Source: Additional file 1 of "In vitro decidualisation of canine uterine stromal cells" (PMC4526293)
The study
The authors isolate stromal cells from the uteri of healthy, non-pregnant bitches in early dioestrus, culture them, and treat them with dbcAMP, a cell-permeable cyclic AMP analogue. They test whether this makes the cells decidualise, that is, turn into the maternal decidual cells of the placenta.

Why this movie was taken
To follow living cells under treatment and compare them with untreated cells filmed at the same time. Left panel: control cells (0 mM dbcAMP). Right panel: cells in 0.5 mM dbcAMP. Both are first-passage primary cells in 6-well plates, in medium with 0.1% BSA and no serum, at 37 °C and 5% CO2. Greyscale transmitted-light images with no fluorescent marker; 10x objective. Images were taken every 5 min for 72 h (864 cycles); the movie may not show every image, and many of its frames are repeats. No running clock is printed. Scale bars 100 µm.

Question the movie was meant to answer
How do the appearance and density of the cells compare with and without dbcAMP over 72 h?

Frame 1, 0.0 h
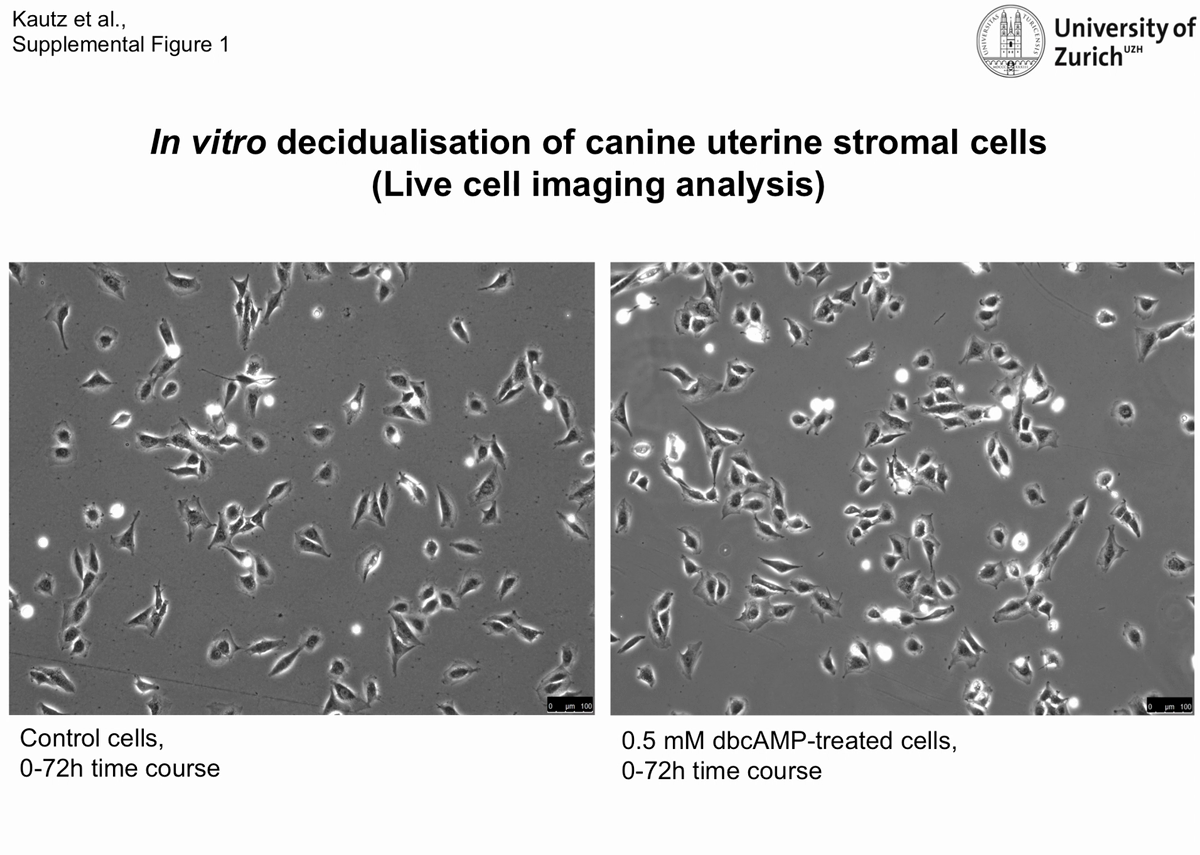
These are fibroblast-like stromal cells from the dog's uterine lining, the connective tissue cells that can become maternal decidual cells when an embryo implants. In the canine placenta, decidual cells are the only cells known to carry the nuclear progesterone receptor (PMC9763427), so they link the mother's luteal progesterone to the maintenance of pregnancy. In the uterus, signals such as prostaglandin E2 can raise cAMP inside stromal cells. dbcAMP bypasses the receptors: it enters the cell and activates protein kinase A, which in other species' stromal cells switches on decidual genes and remodels actin. In an immortalised dog uterine stromal line, the same dose for 72 h turns fibroblast-like cells into rounder, larger ones (PMC8996927). The experiment asks whether that push alone changes these primary cells' shape and number, with serum-free medium limiting growth stimulation.

At the start both populations are attached but far from confluent, as single cells and small clusters with much bare substrate between them. Shapes are already mixed in both: bipolar spindles, triangular cells with short processes and compact polygonal cells, so a rounded outline alone cannot yet signify decidualisation. The scattered phase-bright spheres are rounded or poorly attached cells, either dying or dividing; one frame cannot say which. The treated field begins somewhat more crowded, so later density must be judged against each field's own start.

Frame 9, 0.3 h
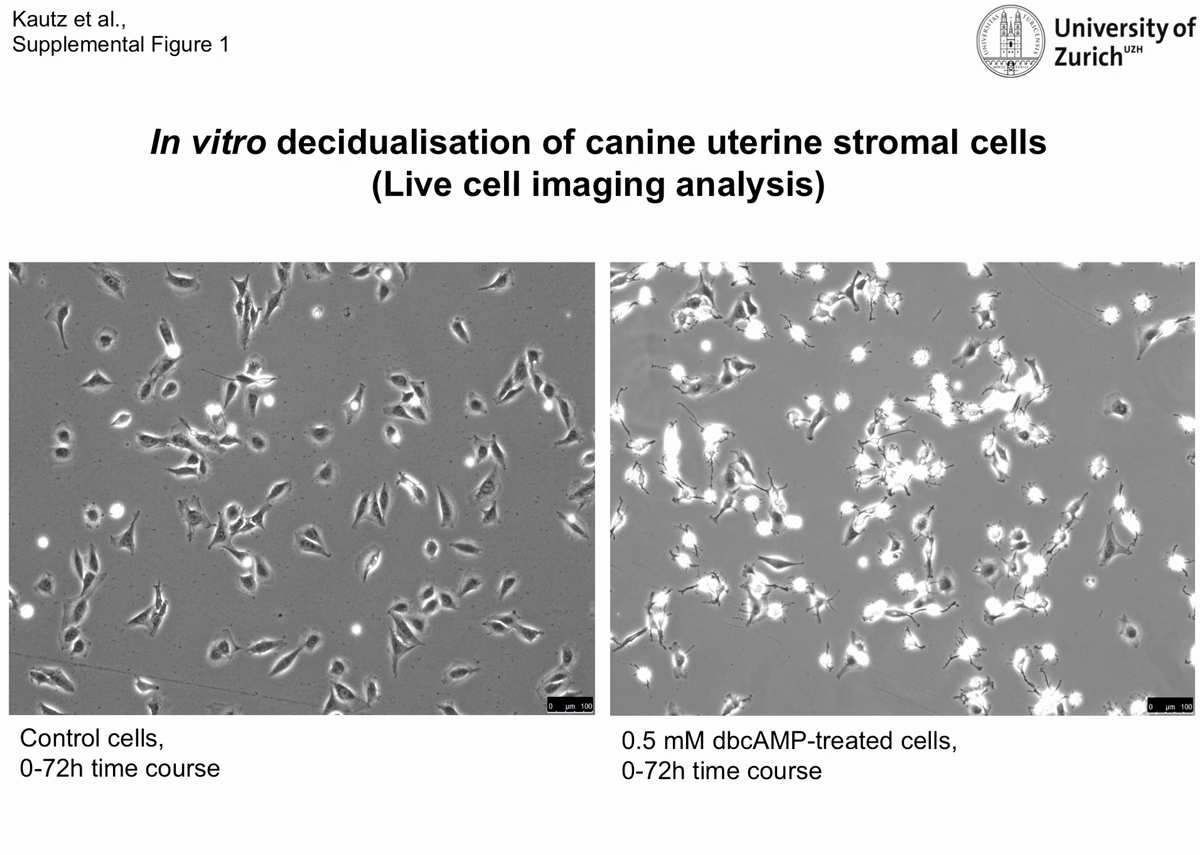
The dbcAMP-treated cells have retracted. They were still flat in the first frames, but most have now pulled their bodies into phase-bright, nearly spherical mounds with thin, often branched processes radiating around them. The cells largely stay at their original sites, so the processes are probably parts of the old footprint still held by adhesions. Some flat spindle and polygonal cells remain, so the response is uneven.

The collapse is already complete in a single step, and the whole field shifts slightly at that moment, so the recording was probably interrupted there and the true speed of the retraction cannot be read. In prostate LNCaP cells, raised cAMP acts through protein kinase A to inactivate RhoA, and the cell bodies round up over branched processes within an hour, without new protein synthesis (PMC3510439). The same loss of contractility, rather than a decidual gene programme, is the likeliest cause here, although a disturbance from adding or changing medium could also contribute. Rounding alone does not show death or mitosis.

The control picture is a repeat of its opening one, so it cannot yet say whether the response is specific to dbcAMP. Whether the treated cells respread will separate reversible remodelling from injury.

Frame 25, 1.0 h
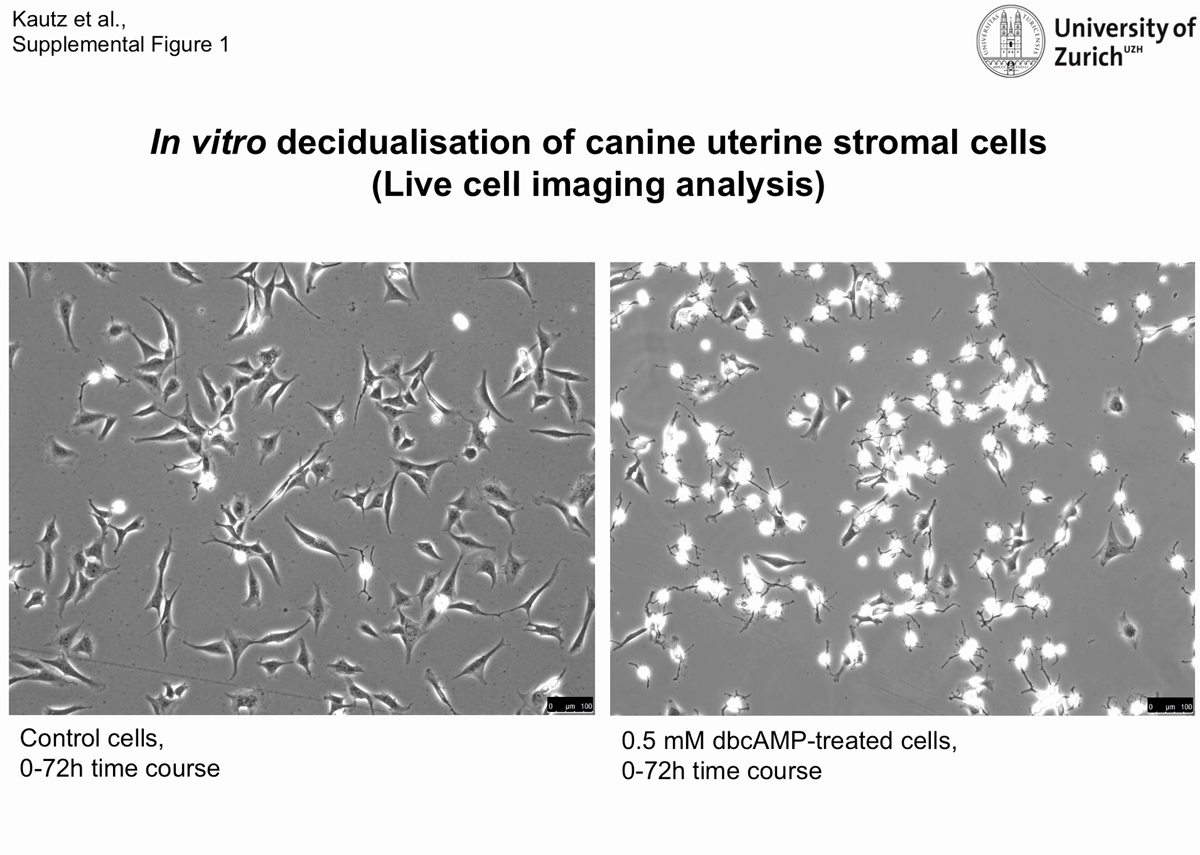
The two populations now diverge clearly. Control cells are flat and extended, with long spindle and multipolar shapes and more contacts, whereas most dbcAMP-treated cells stay drawn up as bright mounds on thin, branched processes. Their bodies look rounder, but most hold their sites, so adhesion persists. This suggests sustained loss of cortical tension and stress fibres under continued PKA activity rather than a passing disturbance. Only a few cells look flat, and general respreading has not begun.

The control cells change shape and arrangement in one abrupt step, as much as they later do in about three hours. The recording was therefore probably interrupted in this field too, so the displayed hours understate the real time since the first frames, and the panels may not be exactly synchronous.

After that step, control cells round up individually: a small flat cell becomes a bright oval, and another becomes a sphere with retraction fibres. Elsewhere, part of a rounded group flattens again. These events probably reflect mitosis, with daughter cells respreading, though no complete division can be followed.

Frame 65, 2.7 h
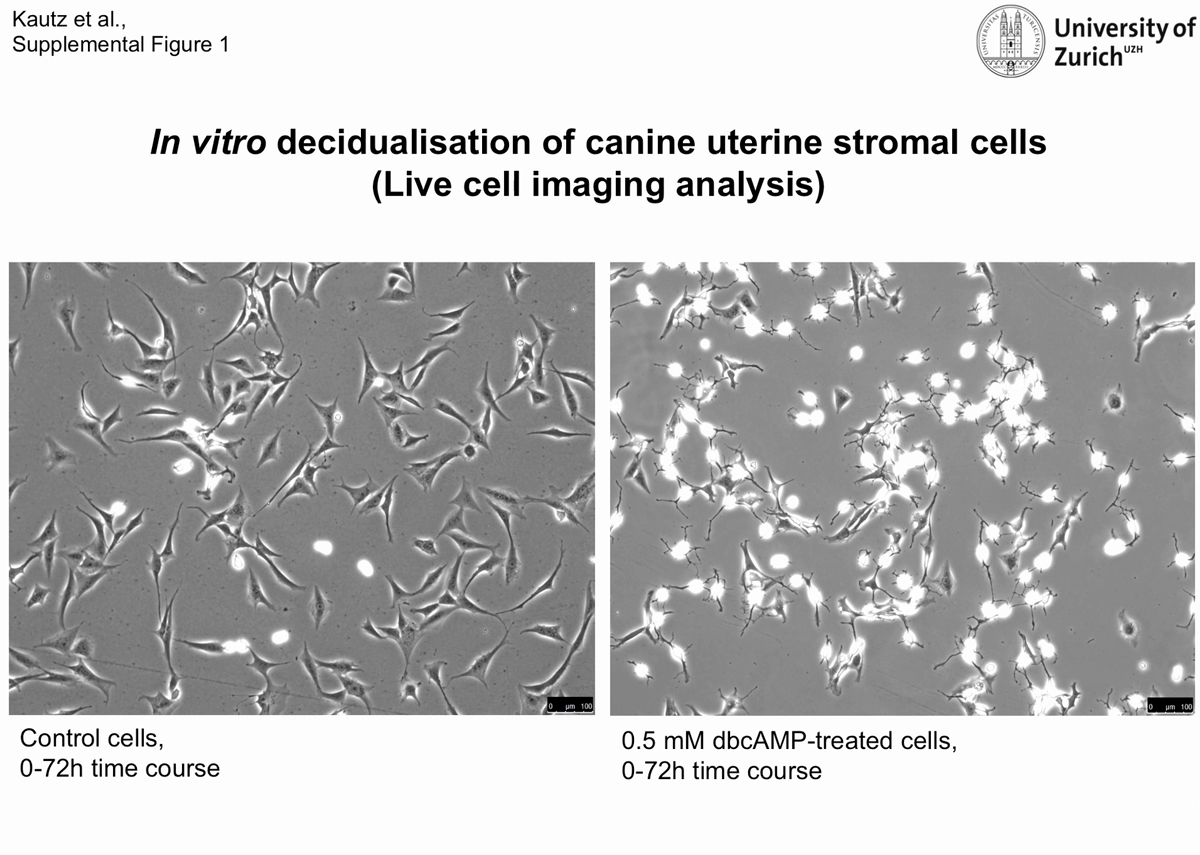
A minority of dbcAMP-treated cells begin to respread while most stay retracted. In the central cluster and among the cells to its lower left, bright mounds give way to flatter spindle and multipolar bodies, some with long tapering arms. Their collapse was therefore reversible. Presumably these cells rebuild adhesions and contractility as signalling adapts, for example through phosphodiesterase or phosphatase activity, or as the compound is metabolised. This does not yet amount to decidualisation.

At least three treated cells do the opposite. A flat spindle becomes a smooth sphere early in the interval, an elongated cell beside a triangular one rounds later, and a large, flat triangular cell near the right margin draws in at about 2.5 h and is a smooth oval by 2.6 h. Each could be entering mitosis or retracting late.

Control cells keep moving and elongating. Several flat spindles round into smooth ovals, and two slender, parallel cells now lie where an earlier bright oval stood. This supports division and daughter respreading, although cytokinesis itself is not resolved, and suggests that cycling continues without serum.

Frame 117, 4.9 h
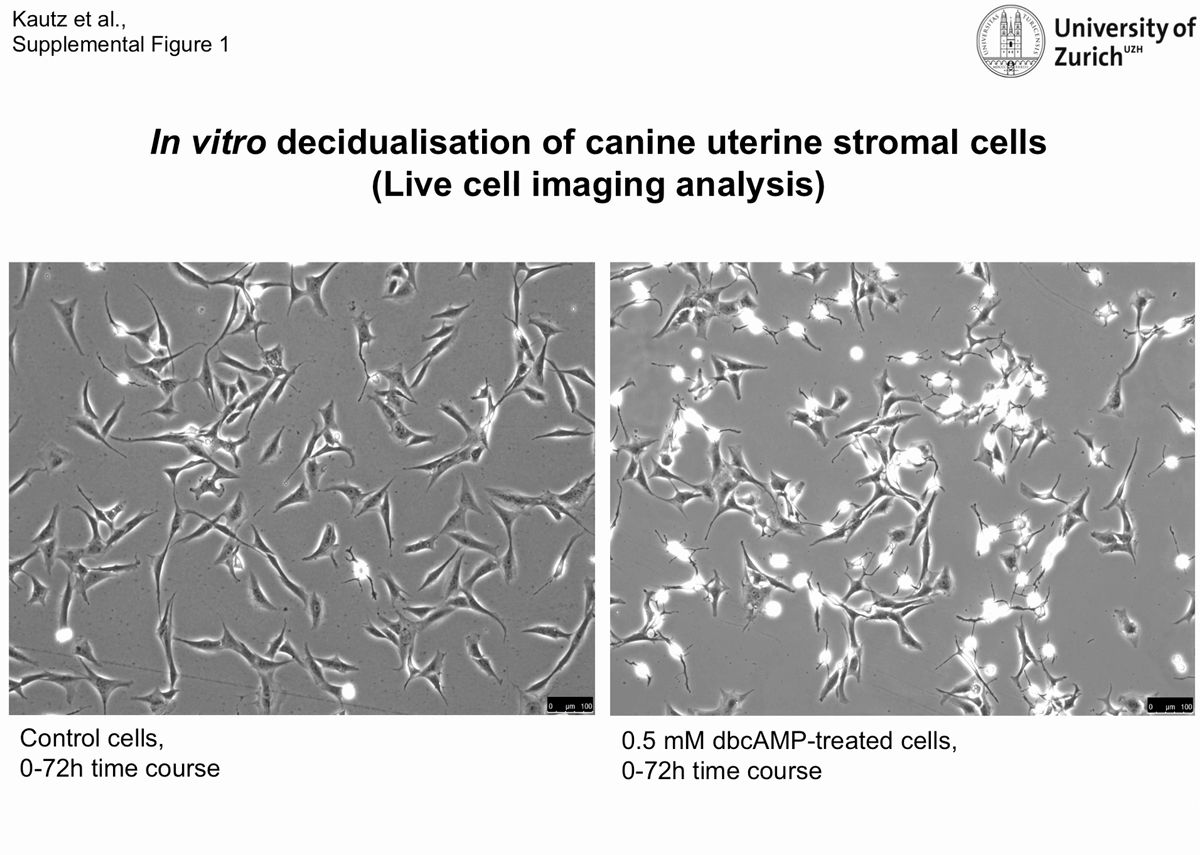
Recovery from the cAMP-induced collapse now spreads through much of the treated population. In the central ring and the cluster to its left, one bright mound after another sinks into a flat spindle or multipolar body, at different times rather than in one wave. Most do so in place as their thin processes broaden into arms, so the adhesions they kept probably serve as anchors for rebuilding actin and contractility. The rounded cells beside the triangular one also open out by about 3.8 h, so that rounding was not death. The large cell that rounded near the right margin reopens from 3.5 h, and separate flat bodies lie at its site by 4.9 h; it may have divided, although a retracted neighbour spreads into the same spot.

Recovery is uneven: the crowded cluster to the upper right and many scattered cells remain retracted, perhaps because cells differ in cAMP breakdown or PKA response. The respread cells still look fibroblast-like, with no clear decidual shape.

In the control, most of the earlier bright ovals give way to flat cells, including a small side-by-side pair, while others round up elsewhere. This fits continued division, although one irregular bright cell stays rounded and may be dying or slow to respread.

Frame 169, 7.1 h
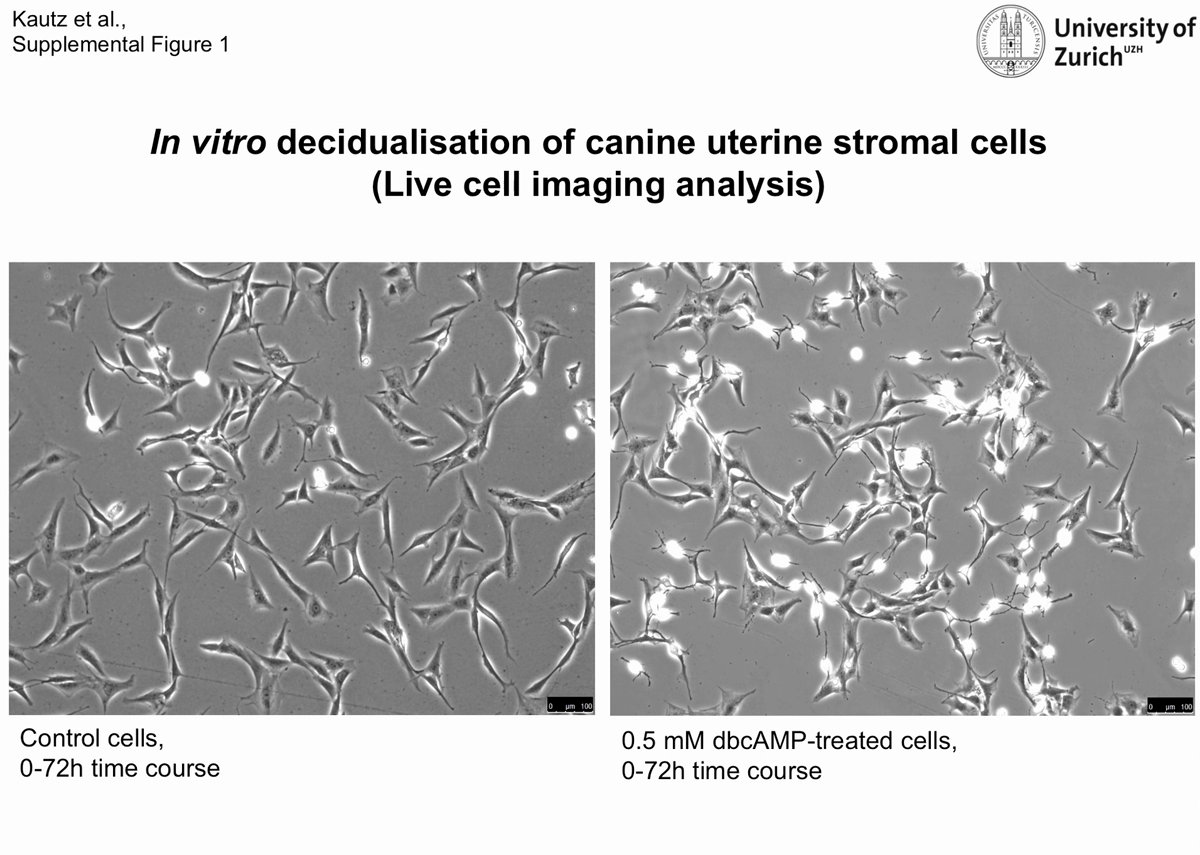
Recovery from the collapse continues in the dbcAMP-treated population and has reached the crowded upper-right cluster, where flat cells now emerge at the margin of a still-bright core. Just below it, one mound sinks into a flat, Y-shaped cell as its branched processes broaden, again reusing its old anchors. Many scattered cells stay drawn up, and a spindle beside the central ring draws up late, so retraction and spreading still coexist.

The treated cells can also complete division. Beside the large flat cell at the lower left, a smooth sphere becomes two-lobed by 5.3 h and gives way to flat, spread cells soon after. This is good evidence for cytokinesis, so the dbcAMP signal has not stopped every cell from cycling, although this cell may have been committed beforehand.

A control cell in the upper left does the same: it rounds, elongates and leaves two small flat cells, all within about 1.5 h. The irregular bright control cell I suspected of dying has spread out by 6.7 h, making slow respreading more likely.

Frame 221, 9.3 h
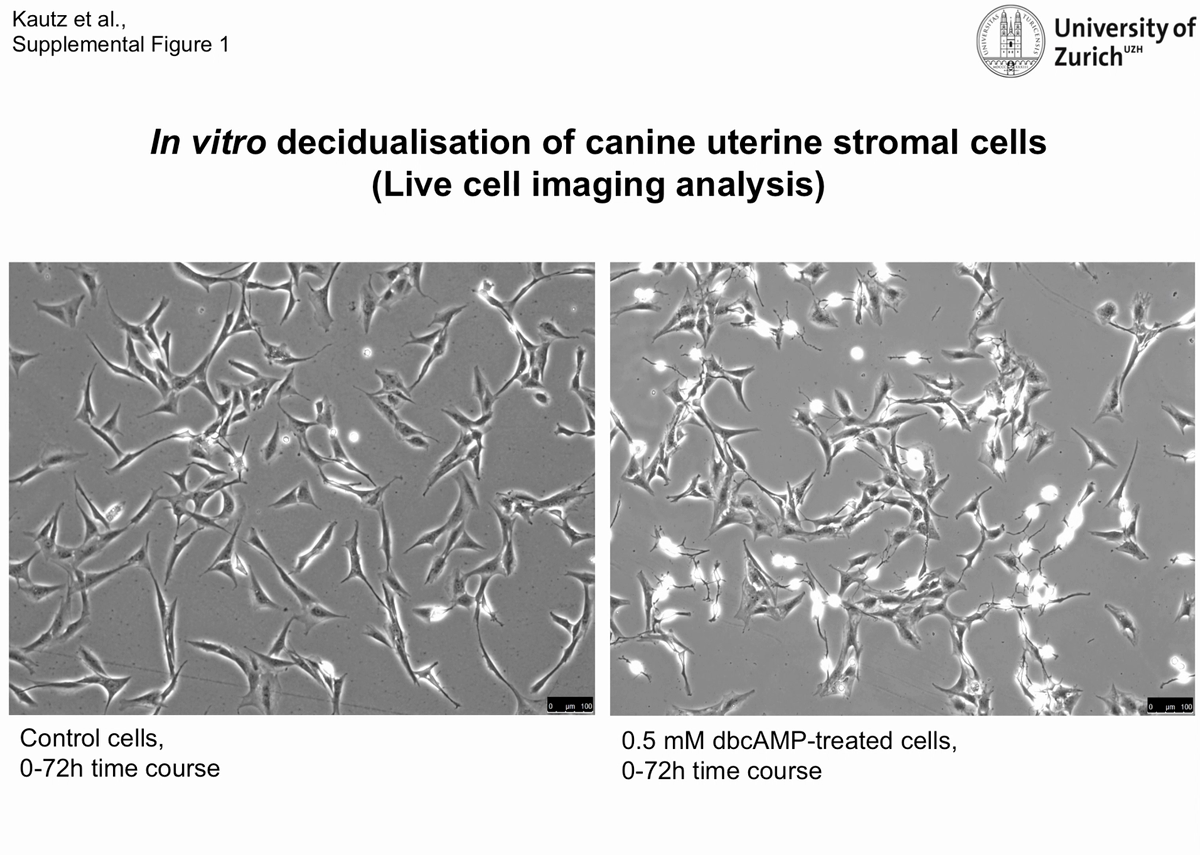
Recovery and retraction run side by side in the dbcAMP-treated population. In the upper-left cluster and around the upper-right core, more bright mounds sink into flat spindles and multipolar bodies, so adhesion and contractility are probably still being rebuilt cell by cell. Right of the central ring, however, previously flatter cells draw up into bright, elongated bodies, which suggests renewed or late sensitivity to cAMP signalling. A flat cell there becomes a large smooth sphere by 9.3 h, probably entering mitosis. At the lower left, a branched cell rounds by 7.8 h and two slender bodies occupy its site by 8.5 h, so it probably divided. These daughters stay narrow with thin processes, perhaps because cAMP signalling slows respreading.

Control cells cycle more plainly: near the right edge, a sphere elongates by 7.4 h and gives way to small flat cells, while near the bottom another stays rounded until about 8.9 h and is replaced by two bright bodies. One free sphere drifts between cells, so it is probably detached. Neither field shows a clear decidual shape.

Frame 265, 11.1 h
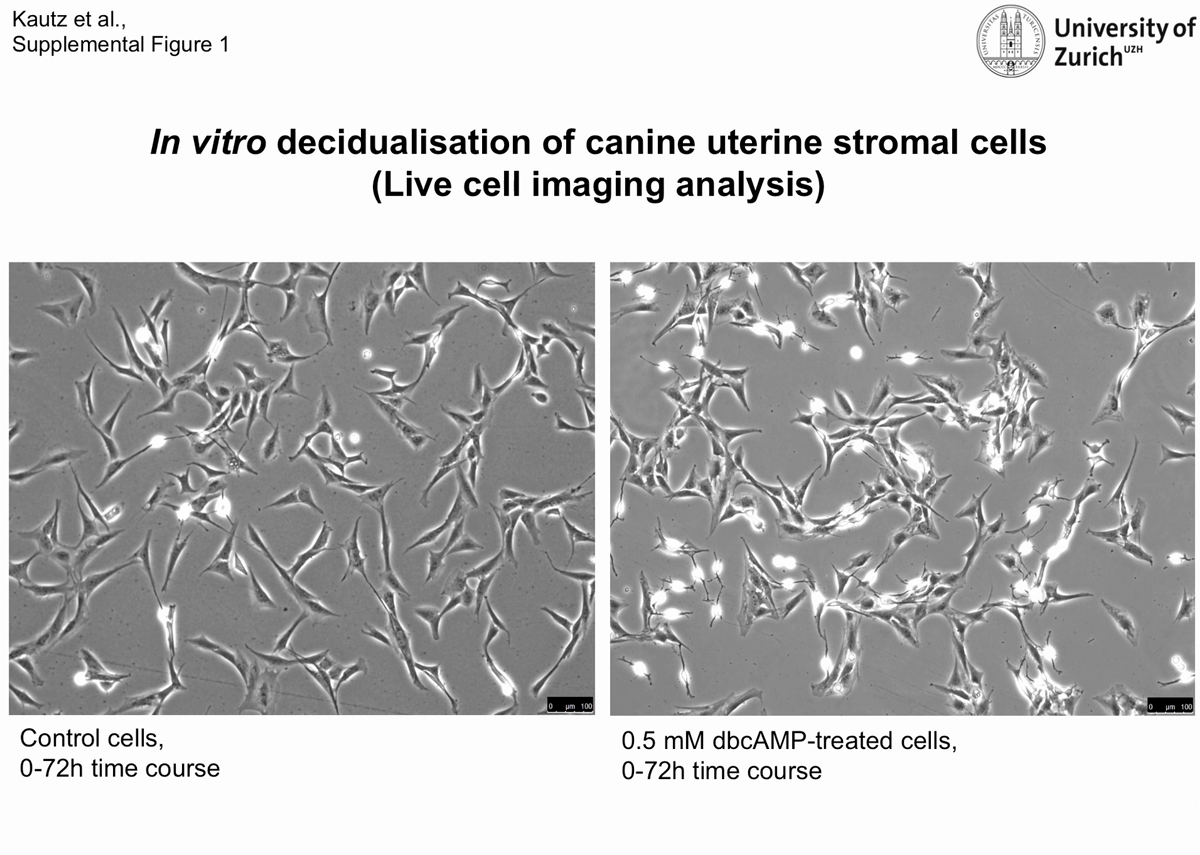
Part of the dbcAMP-treated population is dividing, so the treatment does not disable the machinery of mitosis. Beyond the right margin of the central ring, a flat, triangular cell rounds by about 9.9 h, becomes irregular by 10.8 h, and leaves two small, many-armed bodies at 11.1 h. The smooth sphere beside the ring, which I suspected of entering mitosis, elongates by 10.2 h and then gives way to flatter cells, supporting that reading. Mitotic rounding and cytokinesis need RhoA-driven contractility, so these cells have probably regained it. Cells already in S phase or G2 when treated could still divide, so a later G1 arrest remains possible.

Recovery also continues: a bright mound at the hub below the ring sinks after 10.5 h. The isolated spindle-shaped mound above the ring and many at the lower left stay retracted, though.

In the control, a sphere near the lower right lengthens at 9.9 h and flattens by 10.2 h, probably another division. Other control cells round late in the interval. Neither population looks decidual.

